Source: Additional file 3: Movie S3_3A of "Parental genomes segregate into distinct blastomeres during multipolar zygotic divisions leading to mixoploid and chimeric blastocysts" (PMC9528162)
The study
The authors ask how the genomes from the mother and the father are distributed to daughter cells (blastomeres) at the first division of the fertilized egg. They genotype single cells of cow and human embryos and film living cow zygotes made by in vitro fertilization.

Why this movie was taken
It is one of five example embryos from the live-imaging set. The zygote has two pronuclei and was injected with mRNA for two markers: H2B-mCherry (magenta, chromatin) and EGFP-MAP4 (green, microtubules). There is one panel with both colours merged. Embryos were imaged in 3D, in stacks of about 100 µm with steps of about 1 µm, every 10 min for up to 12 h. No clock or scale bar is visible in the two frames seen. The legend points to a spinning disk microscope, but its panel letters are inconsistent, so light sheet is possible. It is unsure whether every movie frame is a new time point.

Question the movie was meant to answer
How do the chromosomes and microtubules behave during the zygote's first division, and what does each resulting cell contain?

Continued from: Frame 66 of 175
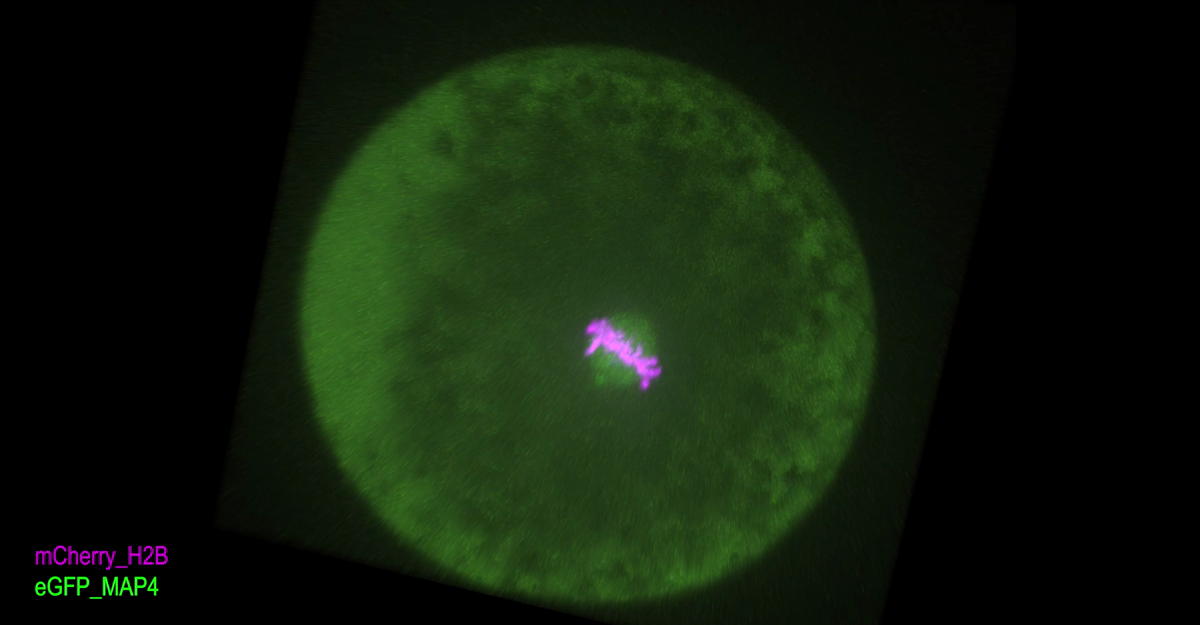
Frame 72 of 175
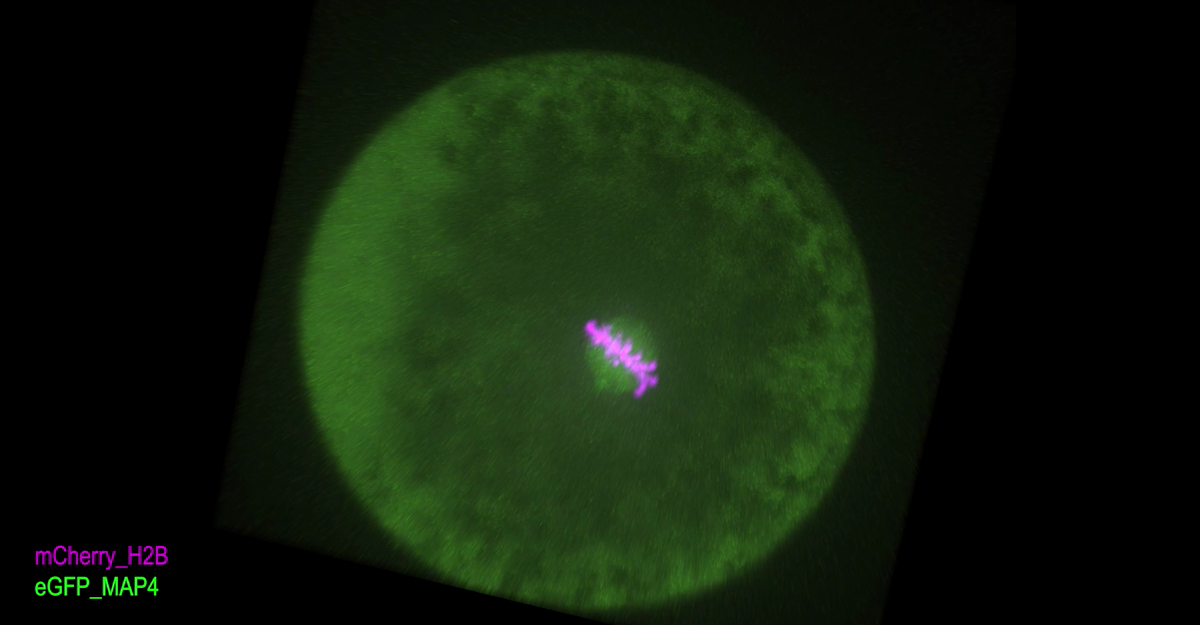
The zygote is finishing congression within metaphase: one of the two hooked ends of the plate has straightened, leaving the chromosomes in a thinner, more even line across the spindle. This happened in a single step between held frames, so probably within one imaging interval. The chromosomes at that end have probably been pulled into line as their sister kinetochores came under balanced tension from both poles, though a slight roll of the spindle could contribute.

The other end still bends toward the same pole and reaches a little farther out than before, so a few chromosomes there may be oscillating or not yet stably attached. Short arms project from both faces of the plate, as expected when kinetochores are held at the midline and arms are free. MAP4 still fills a short, broad half-spindle on each side without sharply focused poles. Sister chromatids have not separated, consistent with an unsatisfied checkpoint, and parental mixing remains unresolved.

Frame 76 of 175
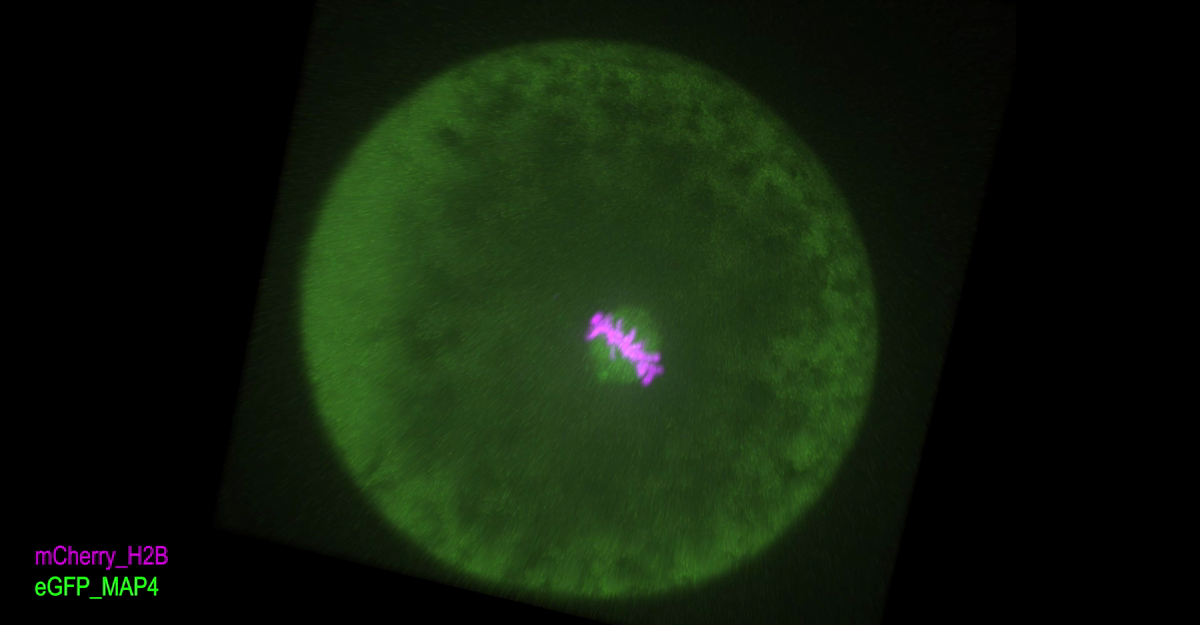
The zygote is holding metaphase, and its plate is still being adjusted at the edges rather than splitting. The end that had straightened now bends again toward the pole that the other end faces, while the hook at that other end has shortened and drawn in. The earlier straightening was therefore not a lasting step toward completed congression. Chromosomes at the rim probably oscillate as their kinetochore fibres grow and shrink, and those at the edge of the spindle may be held less evenly between the poles; a small roll of a disc-like plate could also exchange the two hooks.

Chromosome arms project from both faces into the MAP4-filled half-spindles, with no second chromatin line to indicate sister separation. The spindle keeps its length and orientation, and a brighter MAP4 spot persists at the far side of one half-spindle, possibly one pole. This is a new time point, so metaphase has continued, but whether the checkpoint is still active cannot be seen.

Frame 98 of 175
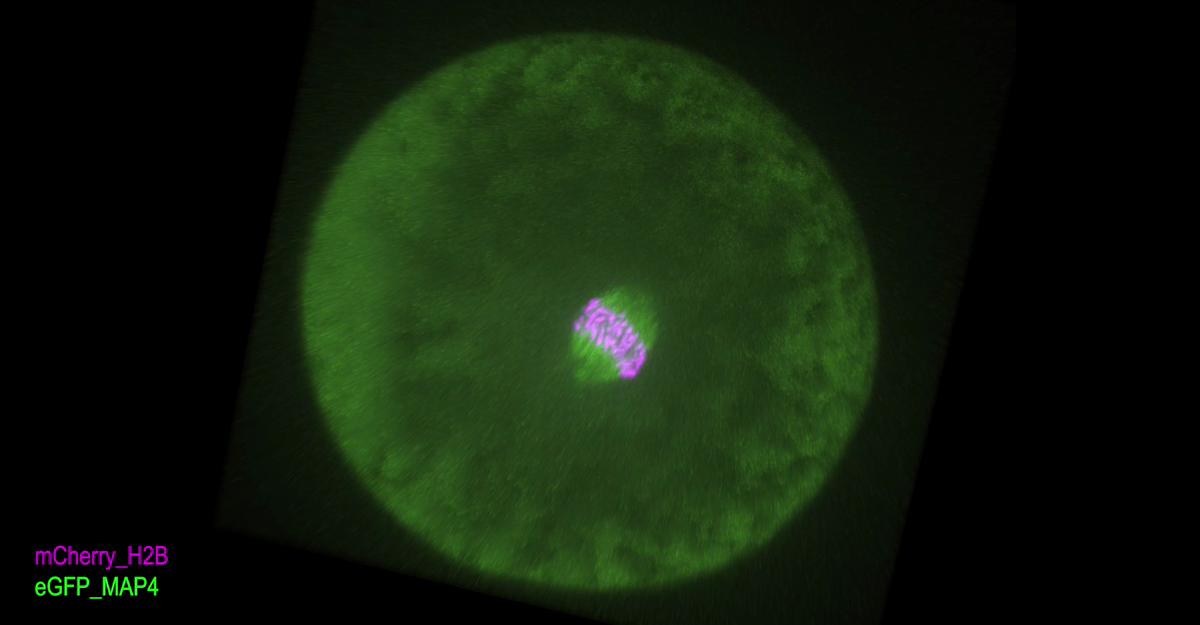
The zygote has probably just entered anaphase, with sister chromatids starting to separate. For most of this interval it stayed in metaphase: the plate's rim kept shifting, and one chromosome stood out from its edge before drawing mostly back in. Meanwhile spindle MAP4 rose by nearly half, probably as fibres gained microtubules. Then, in a single step between held frames, the narrow plate became a band about one and a half times as wide, made of thinner, separate rods, many lying along the spindle axis.

APC/C has probably triggered securin and cyclin B destruction, freeing separase to cut cohesin so that kinetochore fibres can pull sisters apart while their arms trail behind. A tilted plate could also look broader, but it should foreshorten the spindle; instead the MAP4-labelled spindle is about a sixth longer and shows clearer streaks, probably fibre bundles.

No clear gap yet divides two chromatid sets, so lagging chromosomes cannot be judged. Both groups appear to share one division axis, though H2B still cannot show which parental chromosomes go where.

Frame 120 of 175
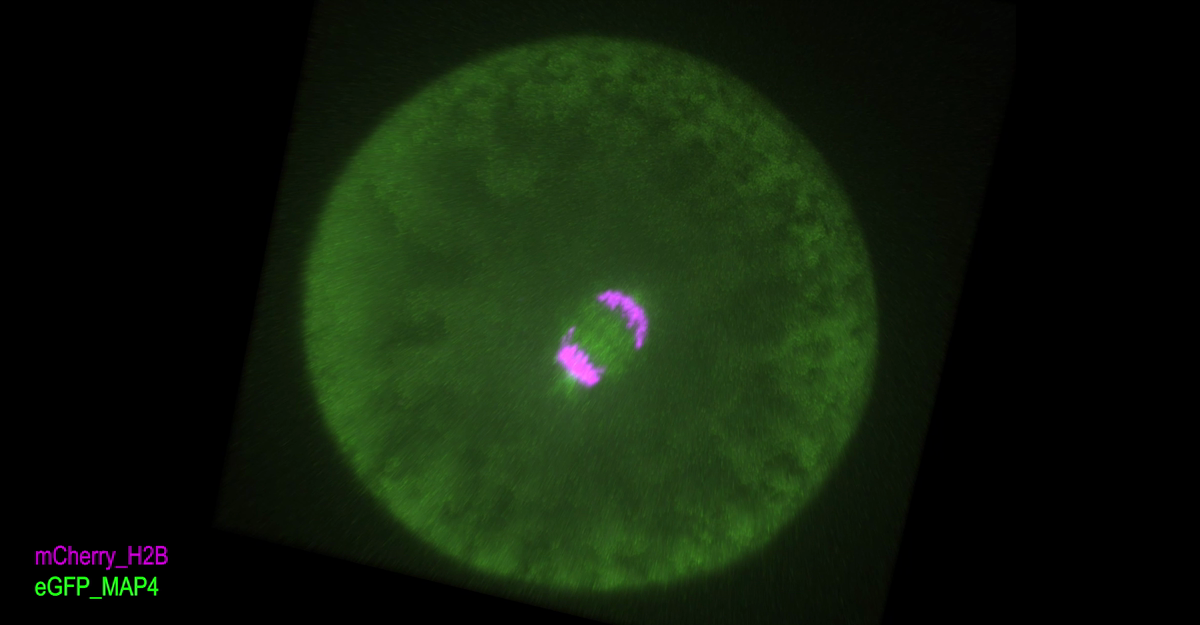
The zygote has carried out anaphase, pulling its sister chromatids into two separate sets, which confirms the earlier reading of anaphase onset. The gap opened quickly, with chromatids stretched along the spindle axis as their arms trailed. Separation then slowed while each set compacted into a curved cap, the centres ending roughly 15 µm apart if the zygote is the usual 120 µm across [PMC8563290]. The sets lie about where the spindle's ends were, and the poles have moved apart by only about a third of that distance, so most movement was probably anaphase A: kinetochore fibres shortening as their microtubules depolymerize. Spindle MAP4 fits this, as its peak fell to about half within two steps while chromatin stayed bright.

MAP4 is now recovering as fibres between the sets, probably a central spindle of overlapping microtubules that can elongate the spindle and position the cleavage furrow, and at a focus behind each set. No furrow is visible.

Rim chromatids lag slightly, and one strand trails from the edge of one set, but none lies stranded in the midzone. The sets' different thickness may reflect viewing angle, not unequal DNA.

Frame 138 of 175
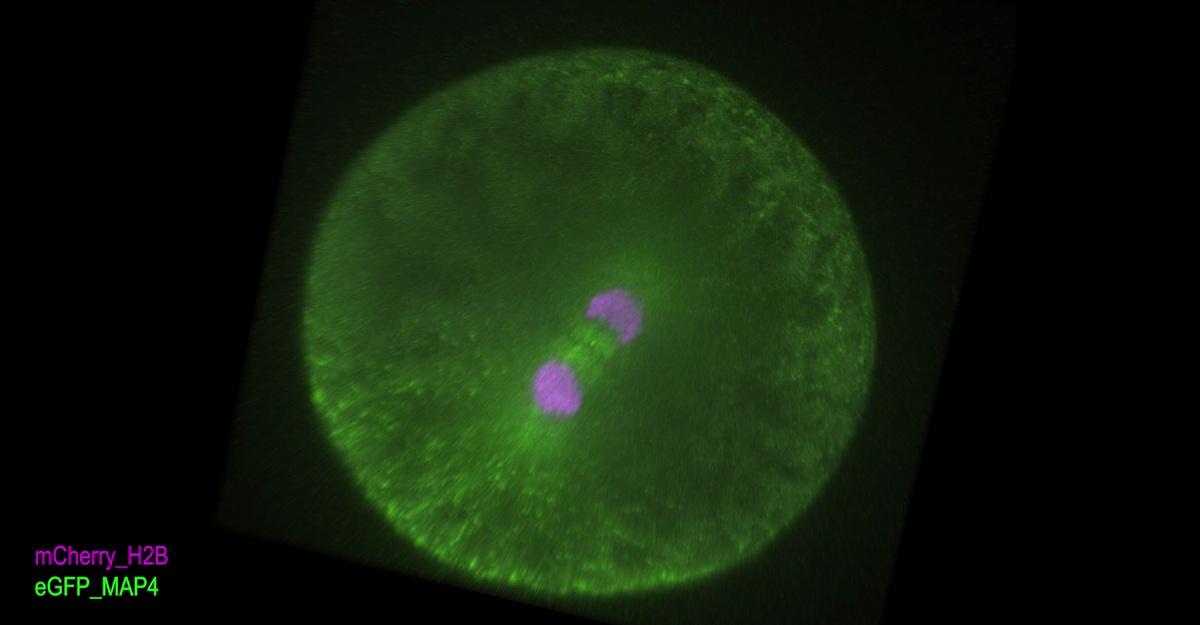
The zygote has passed from late anaphase into telophase, with each chromatid set becoming a rounded daughter nucleus. At first the sets only edged apart and the trailing strand drew in. MAP4 then brightened at both spindle poles, much more at one, and from that one an aster spread as streaks reaching the cortex, while the sets swelled and H2B dimmed and smoothed, as expected when chromatin decondenses. Falling Cdk1 activity probably drives both changes, lengthening astral microtubules and permitting envelope reassembly, though the envelope is unlabelled.

The nuclei are now nearly 40% farther apart and the MAP4-labelled central spindle between them is longer and narrower, so anaphase B has added to the earlier poleward movement, probably through midzone sliding and dynein pulling on the asters. In other large zygotes, such asters help place the furrow; none is visible here. The second aster stays a diffuse glow, perhaps because of viewing depth.

Two main nuclei and no separate chromatin fragment are visible, but H2B cannot show their parental content.

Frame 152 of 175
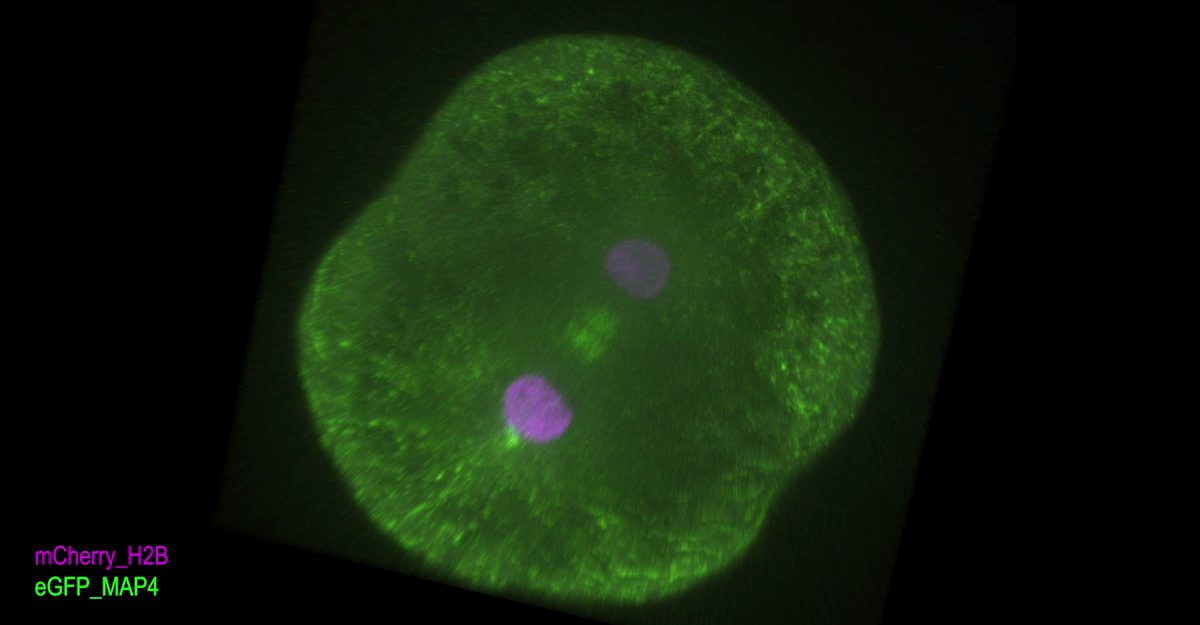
The zygote has begun cytokinesis: its cortex is pinching in from two opposite sides, and a line joining the furrows crosses the MAP4-labelled midzone at roughly a right angle to the axis between the nuclei. The nuclei separated and rounded first, then the cortex flattened slightly and quickly deepened into clear furrows. Signals from the midzone and asters probably activate RhoA at the equator, driving an actomyosin ring, though neither is labelled.

The nuclei are now nearly twice as far apart, while the central spindle has shrunk to a compact patch no longer reaching them. A MAP4-poor stripe crosses this patch at its middle, probably where antiparallel microtubules overlap and other crosslinkers such as PRC1 crowd MAP4 out. Late separation probably relies on dynein pulling through the asters; a bright MAP4 focus beside one nucleus, with streaks toward the cortex, is probably its centrosome.

Both nuclei have swollen into smooth ovals, consistent with reassembled envelopes and decondensing chromatin. One has dimmed much more, probably through depth or faster decondensation, so this is not evidence of less DNA. Each future blastomere should receive one nucleus, with no stray chromatin visible between them.

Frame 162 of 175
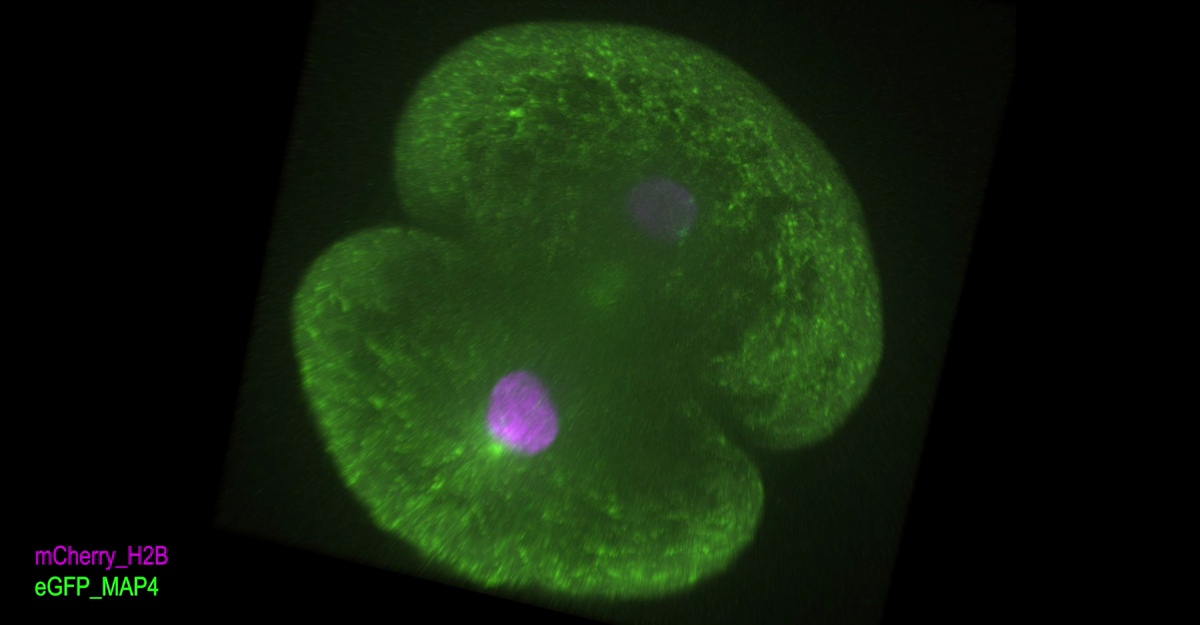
The zygote is well into cytokinesis: both furrows have become deep clefts, and the cytoplasm is bulging into two rounded future blastomeres. Ingression came in two visible steps, a large one and then a smaller one, with held frames between them, so no pause can be inferred. An actomyosin ring is probably constricting while new membrane is added to cover the growing surface. A broad cytoplasmic connection still joins the halves, so abscission is far off.

The nuclei have moved apart by almost half again as their distance, and each has swollen slightly. The MAP4-labelled midzone has faded to a faint patch instead of bridging them, supporting aster pulling as the late driver. Its microtubules are probably disassembling, though a shift in depth could contribute; no compact midbody is visible.

MAP4 still marks the aster beside the brighter nucleus, which tapers slightly on its opposite side, and a tiny focus at the dimmer nucleus may be the second centrosome. Each half contains one visible nucleus with no stray chromatin, but H2B cannot show their parental content.

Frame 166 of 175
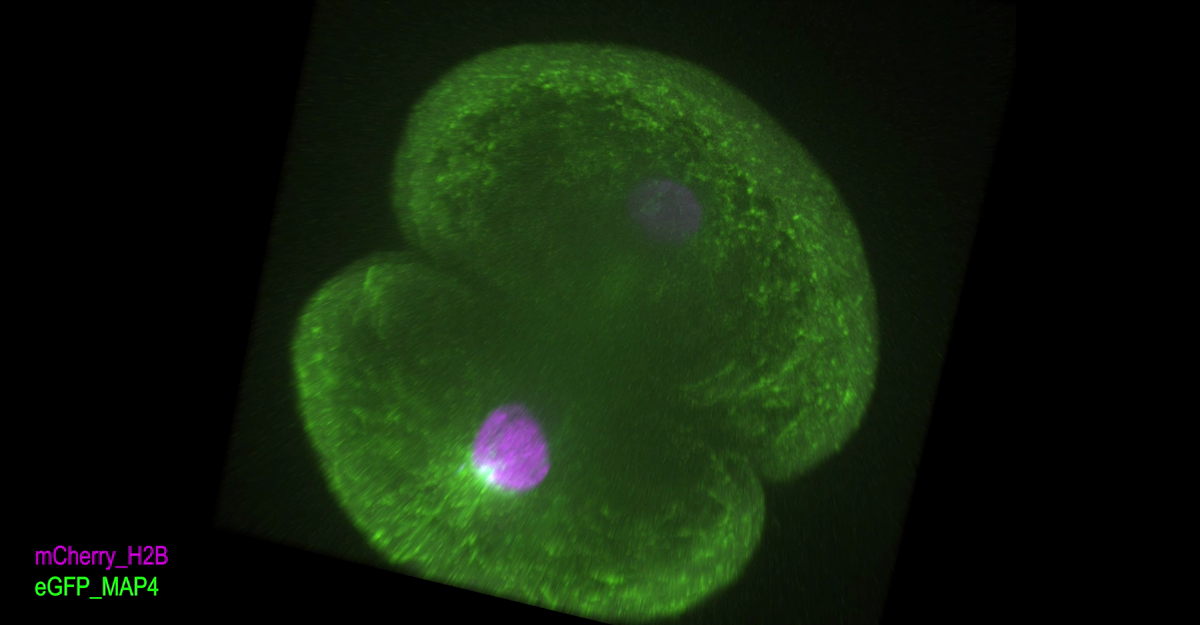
The zygote is continuing cytokinesis, with both clefts reaching farther inward and narrowing as the future blastomeres close against each other. A thin dark line now runs from one cleft toward the center, probably the advancing boundary, although a cytoplasmic connection still seems to join the halves. The contractile ring is probably still constricting while new membrane and adhesion bring the facing surfaces together. This came in one step after held frames, so its pace cannot be read.

The nuclei have moved apart only modestly, each toward its far cortex. MAP4 has intensified at the focus beside the brighter nucleus, and straighter streaks run from it to the cortex, consistent with a centrosomal aster on which dynein pulls, though a shift in depth could add brightness. The tiny focus beside the dimmer nucleus is no longer clear, so that centrosome remains unconfirmed.

The midzone MAP4 patch has almost vanished, supporting central-spindle disassembly, and no compact midbody is visible. Each half still shows one nucleus without stray chromatin.

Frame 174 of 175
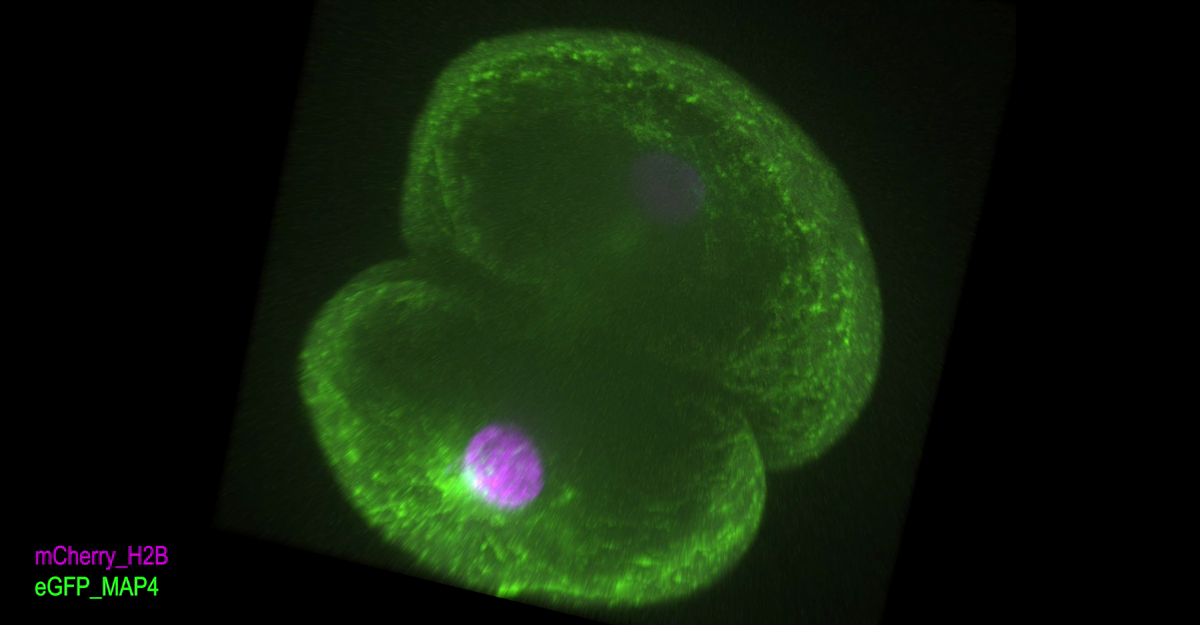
The embryo is close to a two-cell form, with its daughter nuclei settling toward an interphase-like state. In two steps between held frames, the clefts became tighter, and dark boundaries now run inward from both sides, although their meeting in the middle is not resolved, so abscission cannot be claimed.

The nuclei have moved apart by roughly another eighth of their distance. The brighter one has lost its taper and become round, suggesting that pulling through its aster has eased or that its reassembled envelope, probably still importing protein, has evened out. MAP4 beside it has spread over a wider area without its centre weakening, and the long straight streaks have given way to a broader mesh of short ones, probably as the mitotic aster turns into an interphase microtubule array. The dimmer nucleus has kept swelling while its H2B fell further and its sister's rose slightly, so the difference is probably one of depth.

No distinct midzone bundle or midbody is visible, only a faint MAP4 haze between the nuclei and toward the dimmer one. Each future blastomere contains one visible nucleus and no stray chromatin, consistent with an apparently bipolar division. H2B cannot show whether each received both parental genomes, or reveal a small chromosome-number error; that needs single-cell genotyping.

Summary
At first division, microtubules must gather two separate parental chromosome sets onto one spindle before sister chromatids separate. In this cow zygote the condensing sets first drew apart around a MAP4 focus, then closed in on it (frames 1–23); it is probably a centrosome. Chromosomes formed a hollow ring over a growing MAP4 mass in prometaphase (29–37), which became an elongated two-ended spindle (38–44). A single plate formed by about 66 on a nearly round spindle and kept adjusting at its rim. Anaphase began at about 98; by 120 two chromatid sets were separated by MAP4-labelled fibres, mostly by movement toward the poles. Asters grew and nuclei re-formed by 138, while midzone elongation and probably aster pulling moved them apart. Furrows appeared by 152 and deepened through 166. By 174 each forming blastomere held one visible nucleus, although complete separation was not resolved.

The movie holds about 40 distinct images, each repeated for four to six frames. At the stated 10 minutes it would last 6.5 hours, with two hours from anaphase to furrow. Human zygotes take about 45 minutes for that step [PMC9643329], and an earlier cow study with these markers filmed every 2.5 minutes and shows metaphase about an hour after envelope breakdown [PMC8563290]. A spacing of a few minutes, giving roughly two hours in all, fits better but is unproven.

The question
The movie answers this partly. It shows clearly that the chromosomes assembled from two groups (1, 23), congressed (44), formed one plate on an apparently bipolar spindle (66) and split along one axis (98, 120). No tripolar division or stranded chromatin was seen. Each daughter contained one visible nucleus (152, 174), consistent with ordinary two-way segregation.

It does not show what genomes those nuclei contain. H2B does not distinguish maternal from paternal chromosomes, two fused parallel spindles look like one in most cow metaphases [PMC8563290], and small chromosome errors would be missed. The much dimmer nucleus is probably deeper and cannot be scored for DNA content. Genotyping both blastomeres would settle this.

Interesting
1. Two MAP4 foci were present from the start, one between the parental sets and one beyond one set (1), yet most microtubules then grew among the chromosomes, and two ends became clear only later (30–38). At metaphase small foci sat off-centre outside a round spindle (46–66), as weakly attached centrosomes do in other cow zygotes. Bipolarity may therefore come largely from microtubules near chromosomes. I am fairly sure of the order, but could not follow the second focus throughout. Label centrosomes and kinetochores, image faster, and ablate one centrosome.

2. Spindle MAP4 rose by nearly half before anaphase, fell to about half within two steps of it, then returned in the midzone, strong asters and a bright cortical mesh (76–174). Falling Cdk1 activity restoring MAP4 binding could explain the late rise but not the drop, which probably reflects fibres depolymerizing. The changes are clear, but their causes are a guess. Compare a tubulin reporter with phosphorylation-resistant MAP4, and inhibit Cdk1 acutely.

3. One strand trailed a chromatid set in anaphase and was later drawn in (102–130). It left the end of the plate whose rim had been most restless, so it might reflect a faulty kinetochore attachment, or simply a long arm. My confidence is low. Track kinetochores through metaphase and anaphase, then sequence both daughters.

